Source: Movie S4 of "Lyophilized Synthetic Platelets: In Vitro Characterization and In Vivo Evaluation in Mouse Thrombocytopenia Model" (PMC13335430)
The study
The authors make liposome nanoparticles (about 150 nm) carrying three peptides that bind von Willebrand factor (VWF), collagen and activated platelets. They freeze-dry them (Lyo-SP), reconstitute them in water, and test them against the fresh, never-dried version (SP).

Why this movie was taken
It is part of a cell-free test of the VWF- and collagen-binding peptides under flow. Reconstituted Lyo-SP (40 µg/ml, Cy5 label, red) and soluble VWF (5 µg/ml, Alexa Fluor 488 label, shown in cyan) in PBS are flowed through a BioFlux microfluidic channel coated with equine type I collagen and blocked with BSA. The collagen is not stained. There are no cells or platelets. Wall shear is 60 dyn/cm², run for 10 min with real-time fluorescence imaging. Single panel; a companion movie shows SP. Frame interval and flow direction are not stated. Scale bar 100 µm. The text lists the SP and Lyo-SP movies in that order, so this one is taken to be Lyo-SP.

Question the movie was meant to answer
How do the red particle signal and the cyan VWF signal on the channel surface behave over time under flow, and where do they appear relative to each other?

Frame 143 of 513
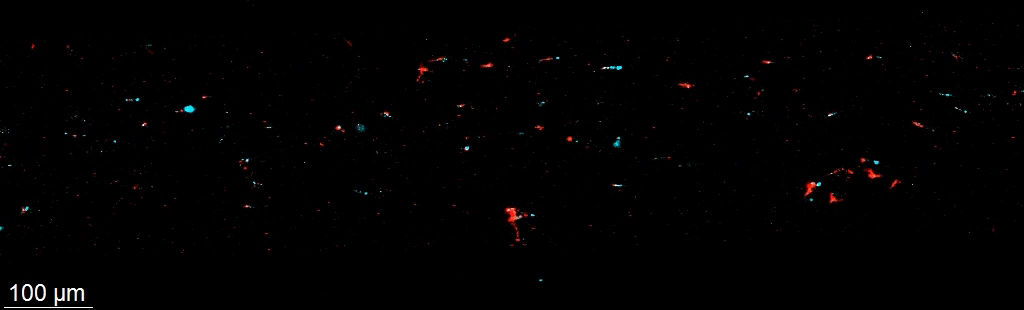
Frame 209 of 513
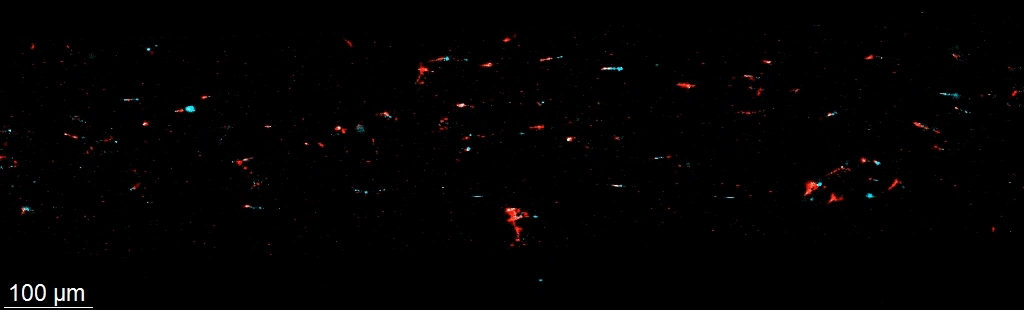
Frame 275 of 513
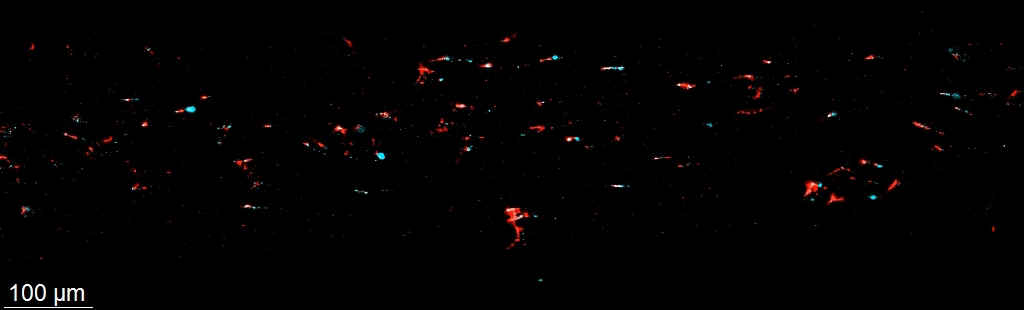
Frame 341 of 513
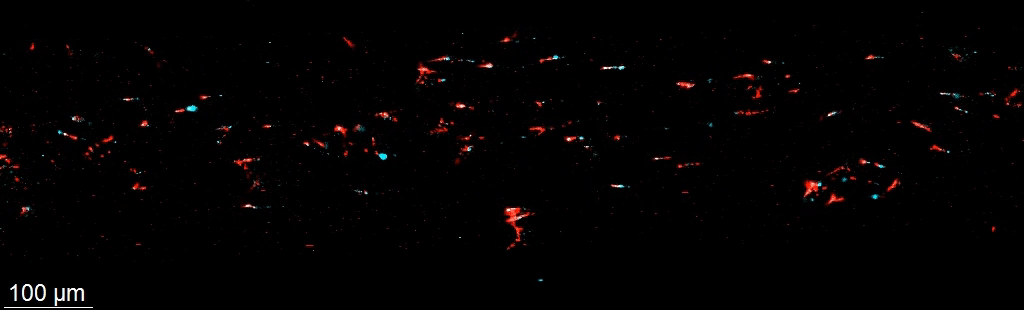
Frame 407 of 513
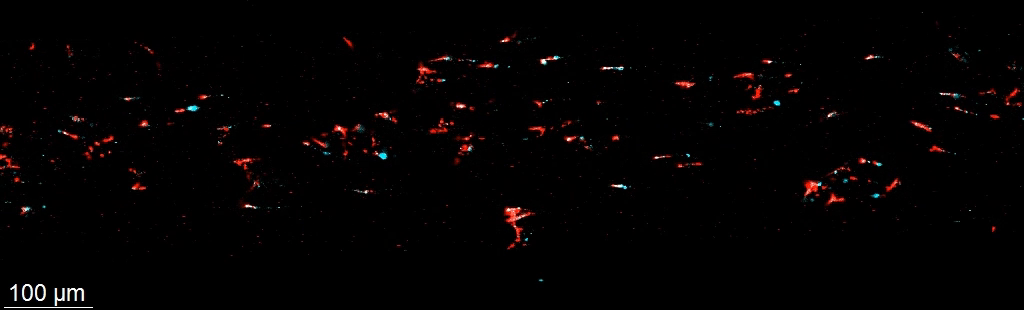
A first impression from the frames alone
Lyo-SP builds up on the presumed upstream face of VWF that was already bound, so the label offset can arise without VWF being captured downstream. Seen: the VWF spot is alone at frame 77. Cy5 then appears mostly on the side opposite to VWF creep and grows there until the end, while VWF stays as a small cap on the other side. The large mass repeats this, with Cy5 collecting at the same edge and almost none on its far side. Inference: at these sites VWF came first and particles piled up against or just ahead of it. This order gives the same offset that the notes mainly explained as VWF tethered behind particles. Direct impact, a local stagnation zone, or collagen continuing on that side could each produce it. This matters because a static end-point image would suggest the wrong order of capture.

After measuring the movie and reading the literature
Particles collect on one side of landed VWF
Where the clotting protein VWF landed before much particle signal, synthetic-platelet particles later built up mostly on its presumed upstream side (10 of 11 sites), but collagen lies on that same side in a movie with no particles, so the unstained collagen rather than the VWF may set the side.

What speaks against the finding comes first. Of its two example sites only the isolated spot is cleanly VWF-first; the large mass landed against a faint particle speck already there. The order does not repeat in the SP movie, where only 1 of 4 comparable landings gained particles. No movie here combines stained collagen with both labels, omits a peptide or reverses flow, so cause is untested.

What is seen: at the isolated spot, VWF lands on a dark patch at frame 66, and red rises more than twentyfold while VWF stays level. Red ends at or just left of the landing point; VWF creeps about 2.5 px right. Across this one movie, 11 of 13 landings with little earlier red later gained red, 10 of 11 more on the left. Other detector settings gave 15/17, 9/9 and 7/7, against about 0.55 for random windows. The first reader's pattern is therefore wider than two sites. However, 7 of the 13 had fainter red beforehand, left-weighted in all seven.

The cause is inferred. In the authors' VWF-only movie, with stained collagen and no particles, collagen is brighter on the left of 22 of 29 VWF landing points before landing, against a 0.49 position null; all 12 settings agree. In SP, red-first landings have red on the left in 15 of 19. So the same layout arises with VWF alone or with particles first. VWF caught on collagen and hanging downstream, with collagen-binding particles coating the anchor, explains both. VWF is also not sufficient: 2 of 13 Lyo-SP and 3 of 4 SP landings gained essentially no red, although some of those clumps faded.

Two results go against collagen geometry alone. Red-first sites in Lyo-SP are evenly split (6 of 12; 15 of 27 at a looser setting), weaker than the low-prior-red sites. And red gain soon after landing exceeds windows matched for final red (mean rank 0.21), although VWF choosing collagen and red seen inside fresh VWF confound that. I put collagen geometry at 65% and a real VWF contribution to particle capture at 20-25%.

The first reader's narrower point holds: a static image does not reveal which label arrived first. Build-up on a VWF face, as opposed to at its anchor, is not shown. The paper plots total bound particle fluorescence and does not discuss the offset. Supplement images S6-S8 could not be opened. The nearest opened work treats nanoparticle adhesion to VWF surfaces by vessel region and downstream VWF strands; only the site-level order in this movie is new.

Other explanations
A. VWF-dependent capture at the upstream tether, ~25%. FOR: left bias is stronger at low-prior-red sites (10 of 11) than at Lyo-SP red-first sites (6 of 12); fast post-landing gain. AGAINST: persistent VWF clumps without red, 2 of 13 and 3 of 4 landings ungained; faint red often already there. The timing test is confounded by VWF landing on collagen and by red seen inside fresh VWF.

B. Stagnation or impact on the upstream face, ~5%. AGAINST: red stays at the landing point as VWF moves off (one site); VWF clumps without red; same asymmetry of collagen with no particles. Direct inertial impact of ~150 nm particles is negligible (inference). No flow test possible.

C. Channel misregistration or drift, <2%. Drift <=0.05 px; opposite-order sites.

D. General leftward growth of red, ~3%. Red-only objects: left 9/right 3 in Lyo-SP, but left 2/right 12 in SP; random-window null 0.55.

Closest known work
Nearest opened: PMC6696590, VWF-A1 nanoparticles on collagen or collagen-VWF in a stenosis. Same: nanoparticle adhesion depends on VWF surface and flow. Differs: pre/post-stenosis regions, pre-coated VWF, no single-site order.
PMC4522708 (opened): VWF strands attached and extending downstream, bundling. Same: anchor upstream, VWF downstream. Differs: endothelial VWF, no nanoparticles.
PMC12960359 (opened): platelet deposition on collagen and VWF coats; no axial order found.
PMC5567343 (abstract opening only): VWF extension in flow.
Left as new: only the site-level order and signed offset of VWF and particles, in one Lyo-SP movie.

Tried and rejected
Channel offset and drift: rejected. Uniform leftward growth: inconsistent between movies. Large mass as clean VWF-first: rejected. VWF-triggered timing: suggestive, confounded. M2 collagen test: positive in 12 of 12 settings; M2 bleaches and drifts ~2 px late, small against 8-25 px windows. Against my reading: Lyo-SP red-first sites split evenly at most settings (6/12, 7/13, 15/27; 3/3 at the strictest), unlike SP; unresolved. My first report called M2 'decisive' and gave 75%; both lowered. Reading that x709 stayed a long-lived clump: narrowed, as its VWF fades 1,488 to 288.

